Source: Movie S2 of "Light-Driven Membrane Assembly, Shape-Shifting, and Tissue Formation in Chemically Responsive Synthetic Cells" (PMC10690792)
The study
The authors make artificial lipids with two azobenzene tails, light-switchable groups that go from trans to cis under 365 nm light and back under 470 nm light. They study how light and added chemicals affect assemblies of these lipids. There are no living cells.

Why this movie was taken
It is part of the description of giant vesicles made only of compound 2 (AB-C10), formed in situ from an azobenzene aldehyde and decylamine, when exposed to 365 nm LED light. Grey-scale light microscopy, which the text indicates is phase contrast; no fluorescent marker. Related images were taken in HEPES-buffered saline, pH 7.5; the movie's buffer is not stated separately. Single panel after a title card. A purple label marks the 365 nm LED; the printed clock appears to be minutes:seconds:milliseconds and reads 00:09:491 at the end. The caption gives the initial 10 s of illumination. Dashed white circles are drawn annotations, not explained in the text available. Scale bar 10 µm.

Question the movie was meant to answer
What, if anything, happens to these vesicles during the first seconds under 365 nm light?

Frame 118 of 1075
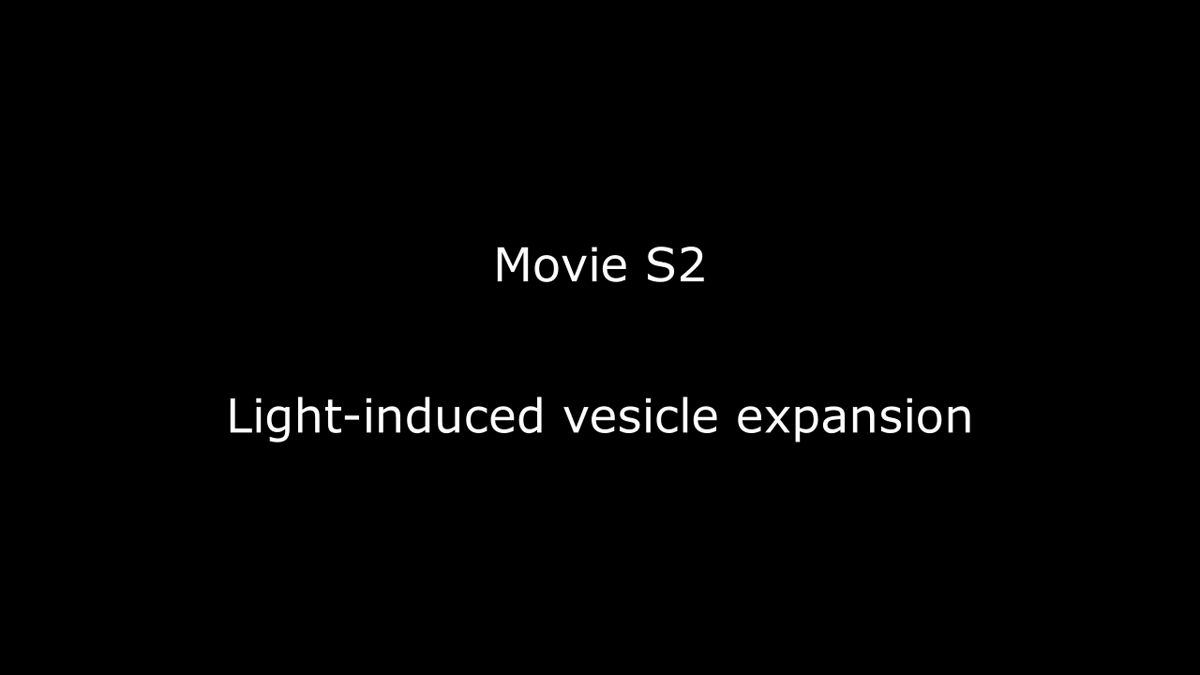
The system is a synthetic membrane with no living cells: giant vesicles built only from AB-C10, a lipid made on the spot when decylamine reacts with an azobenzene aldehyde. Like natural phospholipids, these two-tailed molecules should pack into bilayers that enclose water, but each tail carries an azobenzene. In the trans form azobenzene is long and nearly flat, so the tails can stack closely. Light at 365 nm bends it to cis, which in other azobenzene membranes makes the tails shorter and bulkier, so each lipid takes up more area and the bilayer becomes thinner and softer. Because every lipid here is switchable, the whole membrane could change at once.

The experiment asks what a closed vesicle does with that change. Membrane area can grow within seconds, but enclosed volume grows only if water gets in, so extra area might appear as undulations, buds or tubes, or as a larger sphere if water enters or stored membrane unfolds. Strain could also open pores or burst the vesicle.

No vesicle is visible yet, so their starting state is unknown; they are probably mostly trans before illumination. The title card says "Light-induced vesicle expansion", which is the authors' conclusion, still to be tested against the frames.

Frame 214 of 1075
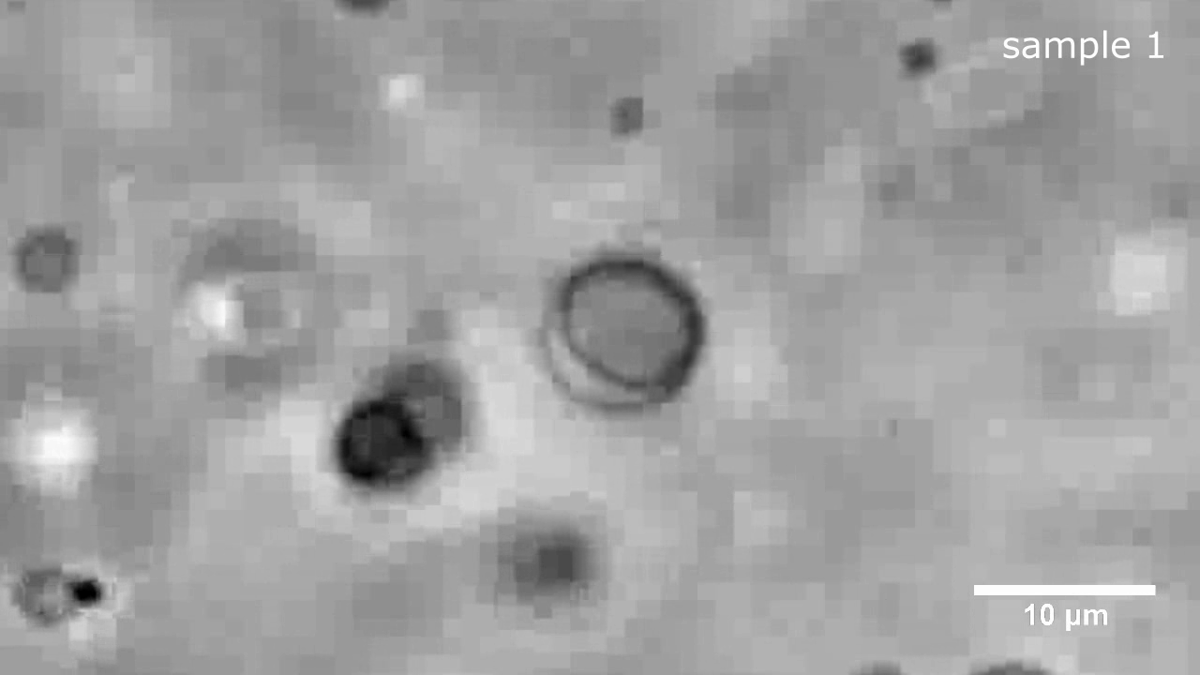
The AB-C10 lipids have closed into membranes that hold water. The clearest vesicle, about 9 µm across, has a second one nested inside it. Over this interval the outer membrane keeps its size and near-round outline, while the crescent between the two membranes shifts from mainly below the inner vesicle to its lower left. The inner vesicle is therefore probably free to move in the trapped fluid, driven by thermal motion and small flows, and the inner compartment also looks slightly oval by the end, perhaps a sign of slack membrane.

Next to it, a dense body stays with a paler partner as the pair turns, so the two are probably stuck together. The dense one could be a many-layered vesicle or a lipid or oil droplet; phase contrast cannot decide.

No LED label is shown yet, so this is probably the pre-illumination baseline: movement without expansion. The nested membrane is one possible store of extra area, but only if it could join the outer one.

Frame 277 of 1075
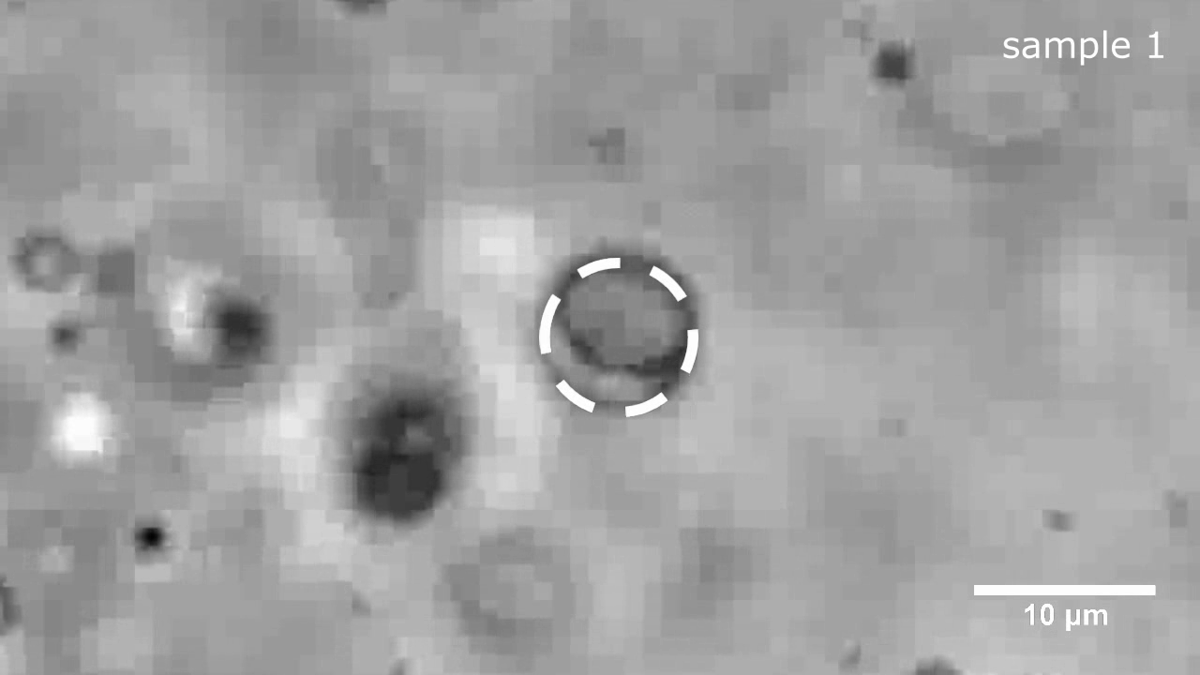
The vesicle is still resting without expanding, but its inner membrane now looks flexible. The inner compartment, nearly round earlier, becomes oval and changes tilt, and its lower edge ends up uneven and blurred, while the crescent of fluid returns to the bottom. A membrane with more area than it needs to enclose its volume can bend like this under thermal motion, so the inner vesicle is probably slack. Tilting or drifting out of focus could explain part of the change, especially the final blur.

The outer membrane keeps its size, about 9 µm across at its outer rim. The newly drawn dashed circle, about 8.3 µm across, lies just inside that rim and probably records the vesicle before illumination, so a rim slightly outside the circle is the resting state, not growth. With no LED label yet, these shape changes give no evidence of azobenzene switching.

The dense body and its paler partner keep turning together and overlap more, yet two lobes remain, so they have not clearly fused.

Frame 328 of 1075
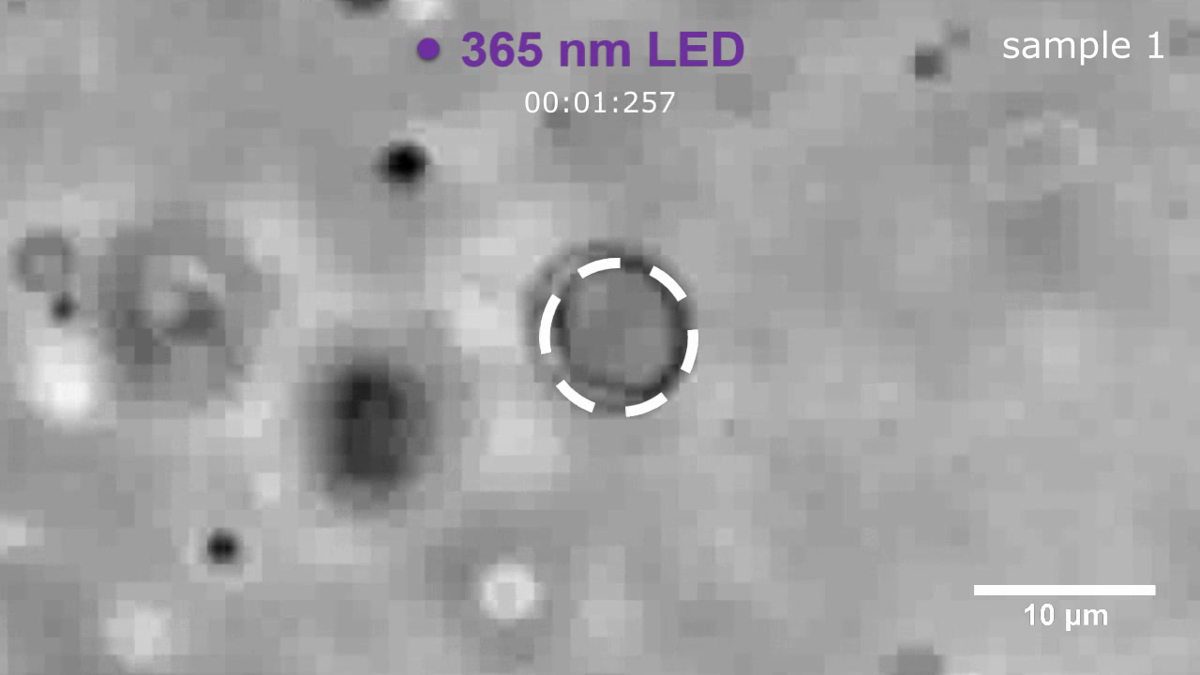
Within about a second of the 365 nm light coming on, the membranes begin to change in the way expected if AB-C10 is switching to cis. In the circled vesicle, the inner compartment goes from a tilted oval to nearly round by about 0.7-0.9 s. By 1.26 s the outer membrane bulges past its starting outline, mostly at the upper left, where a crescent now separates the two membranes. Bulkier cis lipids could supply the extra area, but area alone should make a closed vesicle floppier. Rounding would also need water to enter, unless the inner vesicle has simply turned. The outer gain is still small and one-sided, so drift or focus could contribute.

Farther left, a compact dense body beside a bright patch loses its dark core and gives way to a broad, pale ring about 9 µm across. Stacked membrane may be loosening and swelling, though defocus could look similar. The dense oval next to the circled vesicle loses its internal detail but does not enlarge, so the response is not uniform.

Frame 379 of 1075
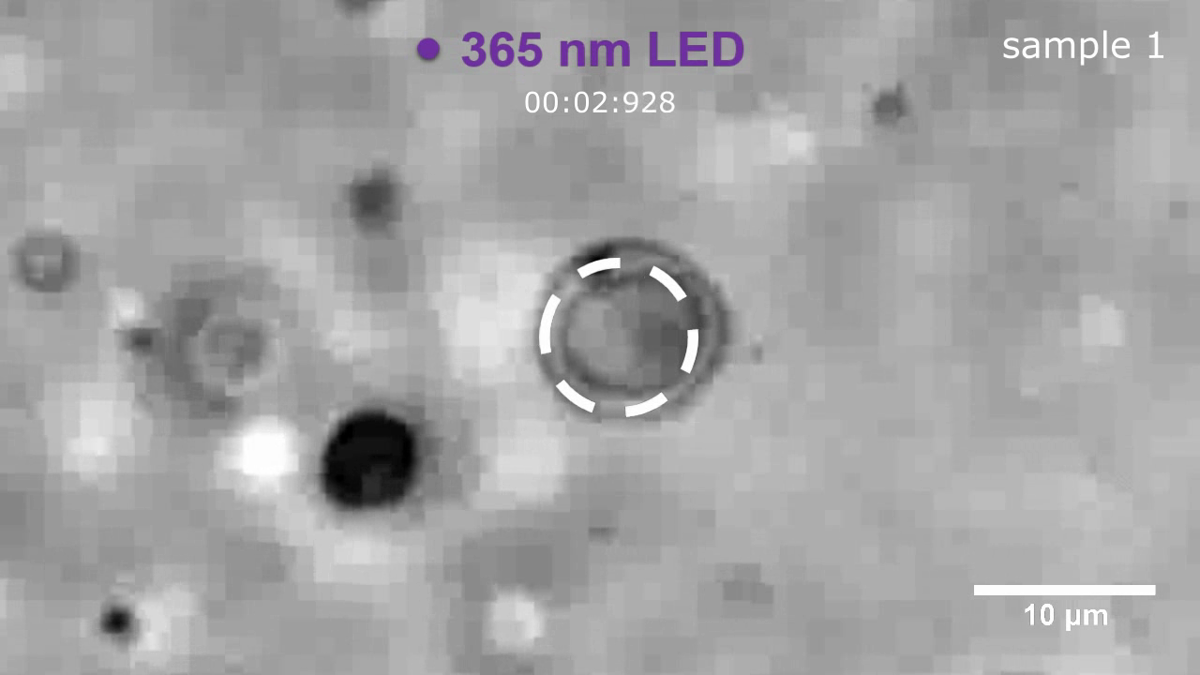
The circled vesicle is now clearly expanding: its outer rim goes from about 9 µm at rest to about 10.5 µm by 2.9 s, with most of the gain after about 1.9 s, and it stays nearly round. The earlier upper-left bulge does not last; the extra width now lies mainly to the right, so the vesicle shifts as it grows. Its inner vesicle enlarges less, so the fluid gap opens nearly all around it.

If both outlines are spheres, outer area has risen by roughly 35%, more than the 20-25% reported for membranes of another azobenzene lipid [PMC10625111]. Cis switching probably contributes, but stored membrane may also be feeding in, perhaps from the dark patch at the upper left. Volume would rise by over 50%, requiring water entry, perhaps through a leakier membrane; flattening could instead widen the outline without it.

The left-hand body regains a dark core, then shows a small ring, so my "loosening" was probably mostly defocus. The dense neighbour becomes compact, round and sharp, by refocusing, rearrangement or both.

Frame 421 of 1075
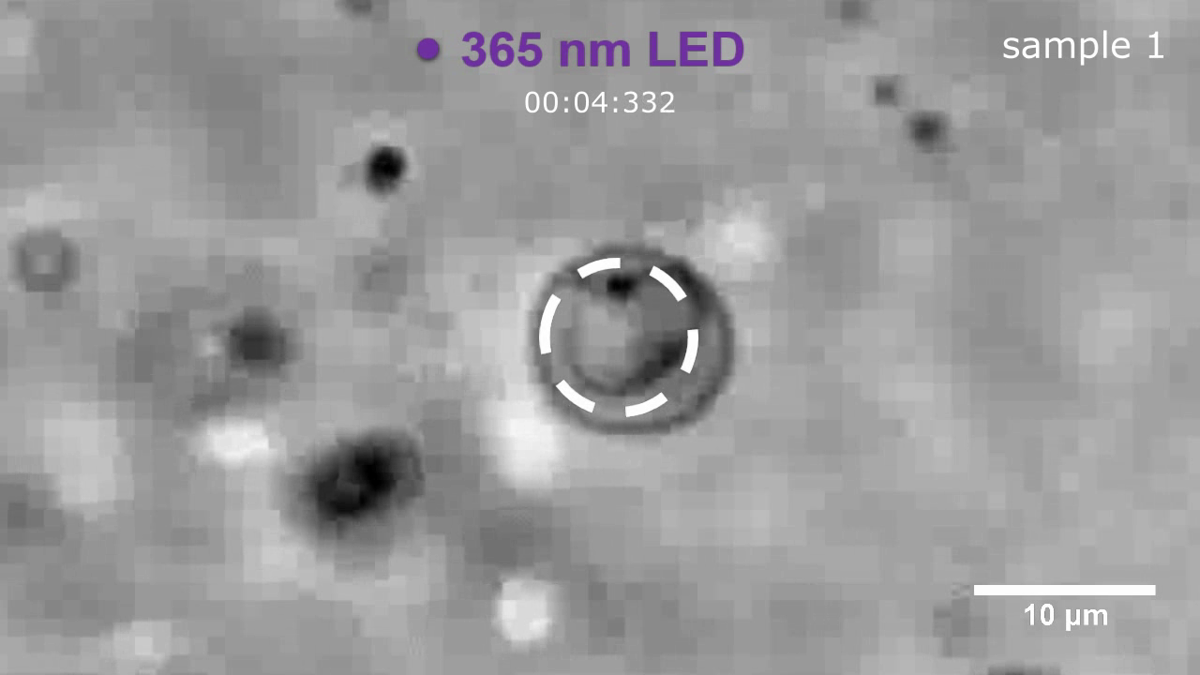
The outer membrane is still expanding, but more slowly. Its mean rim diameter rises from about 10.5 to 11.0 µm in 1.4 s, against roughly 1 µm in the single second before. The slowdown could mean that most AB-C10 has reached its light-set trans/cis balance, or that water entry or membrane supply now limits growth. The outline stays smooth and nearly round with no visible buds, so if it is still a sphere, volume is keeping pace with the added membrane.

The dark patch at the vesicle's upper edge condenses into a compact spot and ends up inside the outer membrane, near the inner vesicle. It has not visibly been used up, which weakens my suggestion that it feeds the outer membrane. The inner vesicle does not grow with its host; its lower-right edge thickens and darkens, perhaps where membrane folds or gathers.

The dense neighbour shows a paler centre, then becomes a blurred, tilted oval again, so its earlier rounding was probably tumbling or refocusing.

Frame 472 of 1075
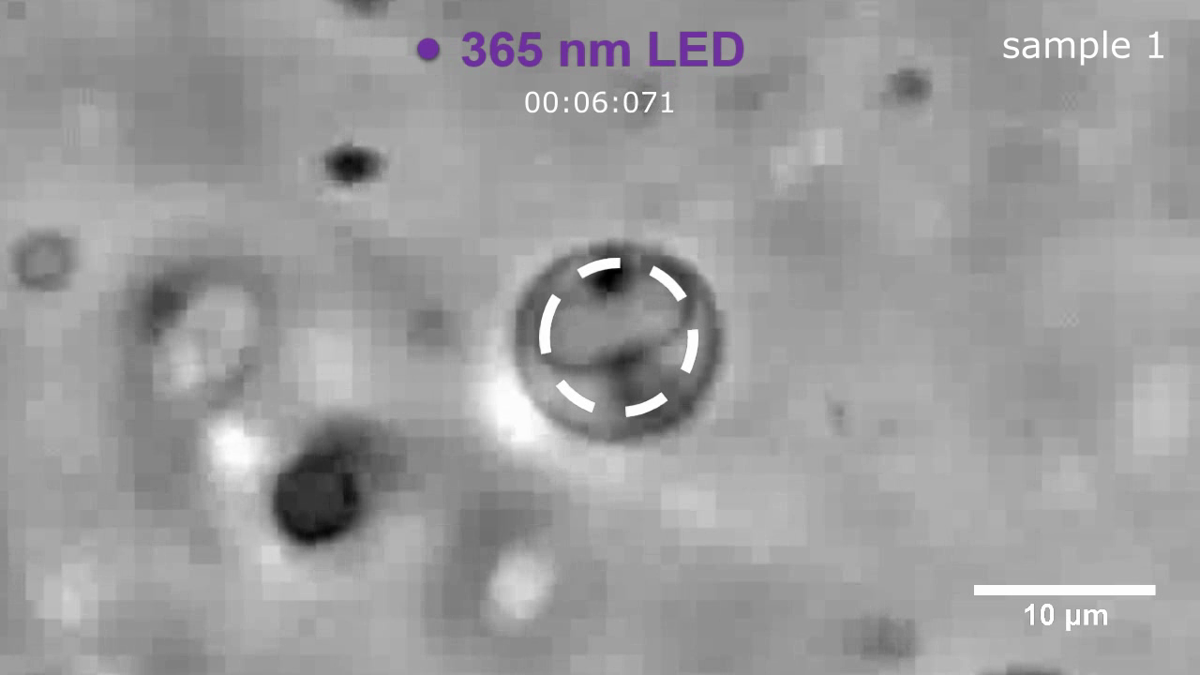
The outer membrane keeps expanding slowly while the inner vesicle changes shape instead of simply swelling. The host's mean rim diameter rises from about 11.0 to 11.3 µm in 1.7 s, roughly half the previous rate. It stays nearly round, so added membrane is still being matched by volume if the host is a sphere.

Inside, the rounded inner compartment becomes a broad, flattened oval by about 5.5-6 s, reaching almost across the host, between the compact spot above and dark material below. Cis AB-C10 may have given it extra area without matching water uptake, leaving it slack enough to flatten. A turning, already flattened vesicle would look similar, and the dark bodies might also press on it.

The left-hand body loses its dark core again and shows a pale oval compartment inside a wider rim, so it is probably a hollow vesicle moving through focus, though swelling remains possible. The dense neighbour ends as a sharp, round body with a blurred lobe behind it, which fits a tumbling pair that has not fused.

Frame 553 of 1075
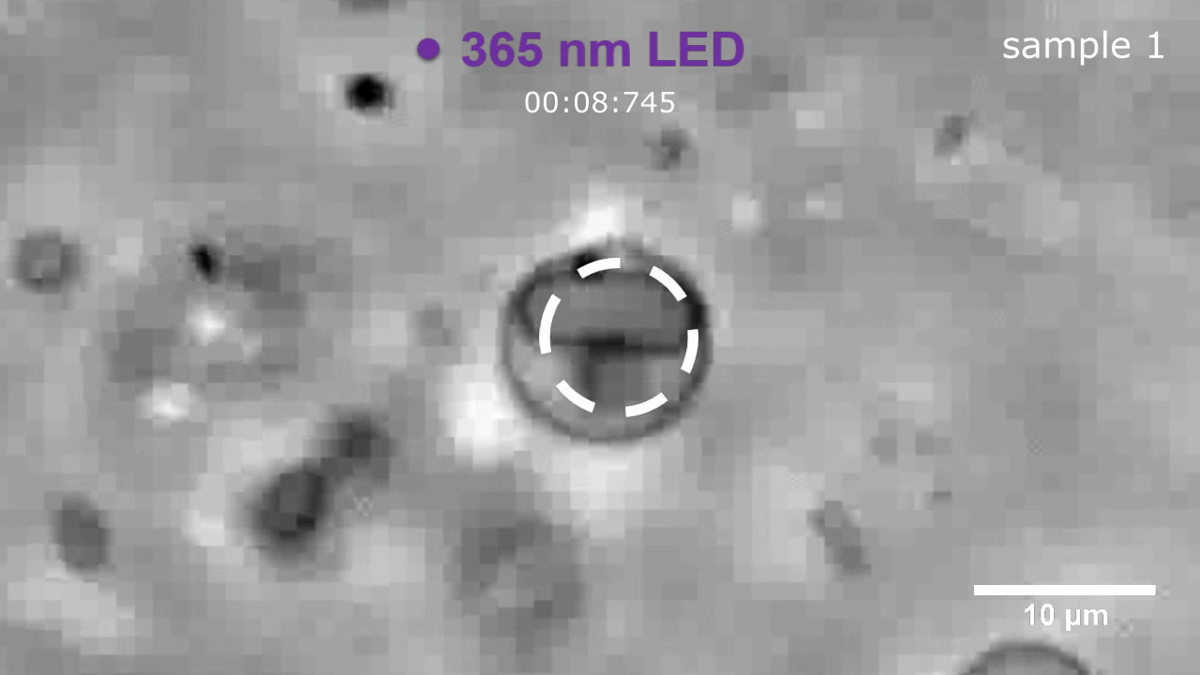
The outer membrane has almost stopped expanding: its mean rim diameter gains only about 0.2-0.3 µm over 2.7 s, to about 11.6 µm, with the light still on. AB-C10 may be nearing its steady trans/cis mixture, or water entry or membrane supply may be running out. The host stays closed and nearly round, with no visible bursting or budding.

Its contents keep rearranging. The inner vesicle's lower membrane first sharpens into a tilted, curved line across the host, then levels and ends nearly straight, with an oblique edge at upper left and a fainter upright band below. The inner vesicle now resembles a dome against the host's upper wall. A straight boundary could be two compartments pressed together at similar pressure, as in soap foam, or a flattened vesicle seen edge-on. The first fits better than simple slackness, since a loose membrane should undulate, but neither is proven.

The dense neighbour opens into two distinct, still-touching lobes as it turns, supporting an attached, unfused pair.

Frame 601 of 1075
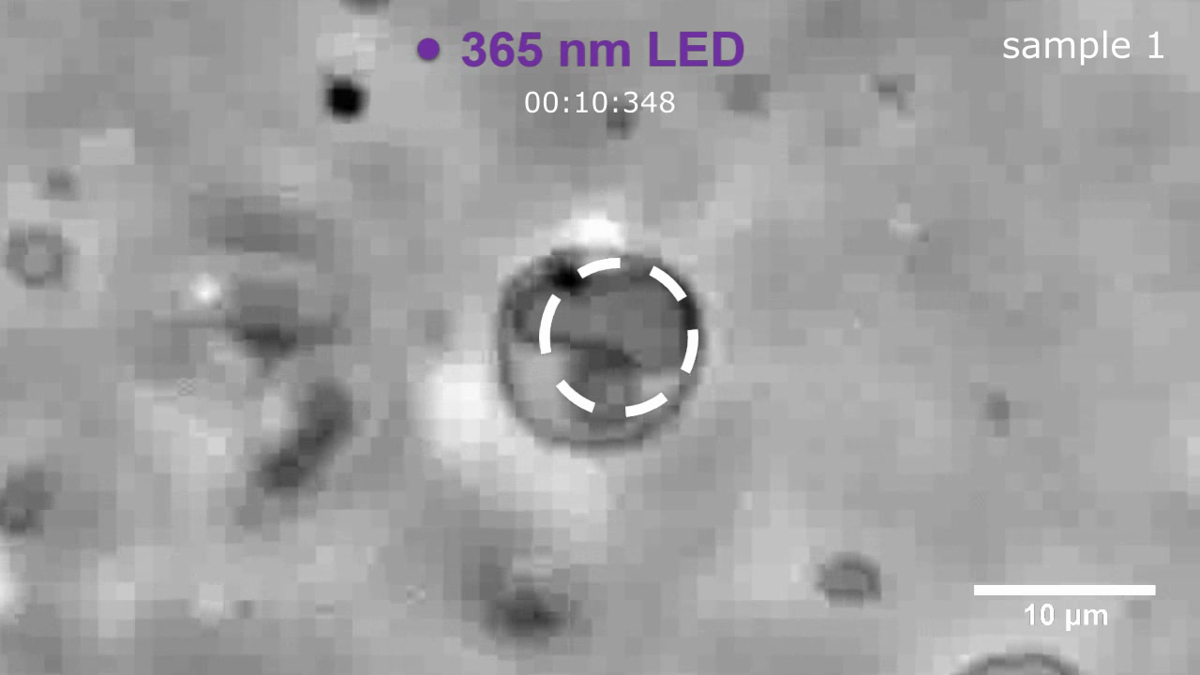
The outer membrane holds its size to the end of 10 s of 365 nm light: its mean rim diameter is level near 11.6 µm over about the last 2 s, and it remains closed and nearly round. Growth therefore tapered off over several seconds into a plateau, which fits AB-C10 reaching its light-set trans/cis balance, though a limit on water entry or membrane supply is still possible. Nothing visibly bursts, buds or shrinks, so the larger vesicle appears stable while the light stays on.

Inside, the boundary across the host tilts gradually and ends as an oblique, thickened, bent band. That weakens my soap-foam reading, since two compartments pressed together at similar pressure should keep a straight wall; a soft inner membrane folding, or turning out of edge-on view, now seems as likely. The compact spot shifts back and forth along the upper wall, so it is probably confined or loosely attached there.

The dense pair loses its neck and looks like one rod. Fusion should eventually round it up, so overlap during turning is the safer reading.

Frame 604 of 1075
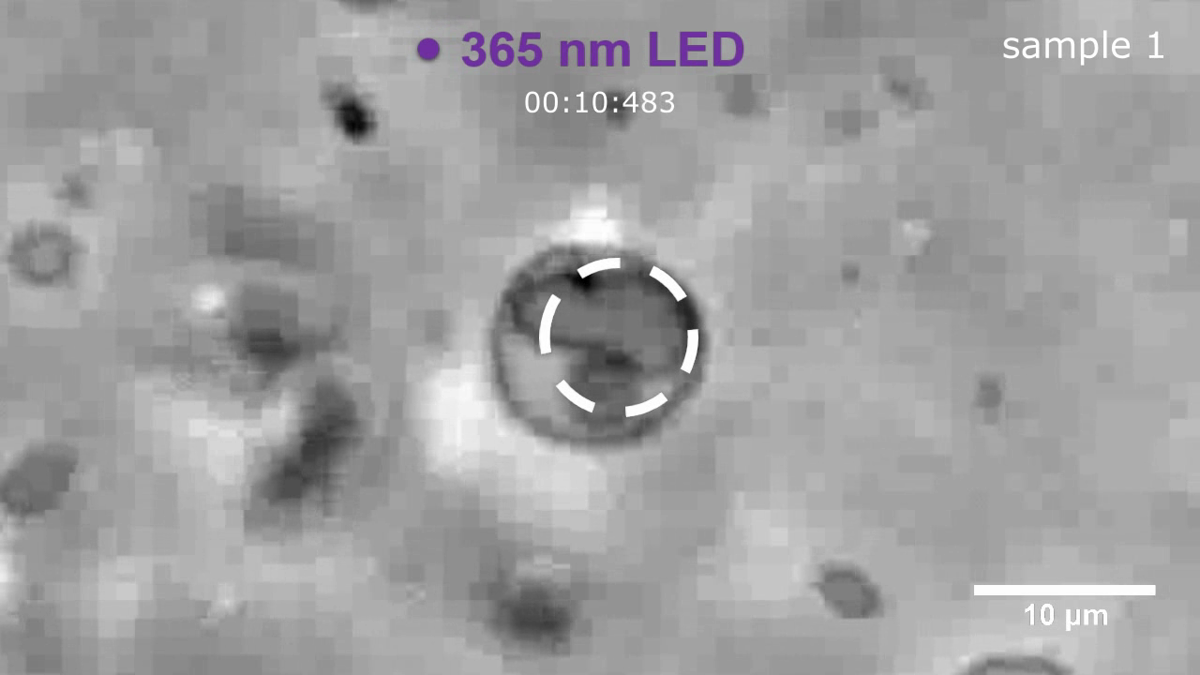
The outer membrane stays on its plateau, as expected over only 0.13 s. It remains closed and nearly round, and although its side away from the dense pair's neighbourhood is unchanged, the side facing the pair sits slightly farther out. That difference is within the blur of the edge, so it is not evidence of renewed expansion.

The inner membrane keeps its oblique, bent boundary with the thickened dark patch near the middle. At the upper left its rounded shoulder now stands a little clear of the host wall, so the inner vesicle is probably still a separate compartment rather than merged with the outer membrane. The compact spot slides slightly along the upper wall, again consistent with loose confinement.

Small free bodies move up to about 1-1.5 µm in different directions, and the dark one above the host turns from round to tilted oval. Thermal tumbling plus local flow probably drives this, rather than light switching or drift of the whole sample.

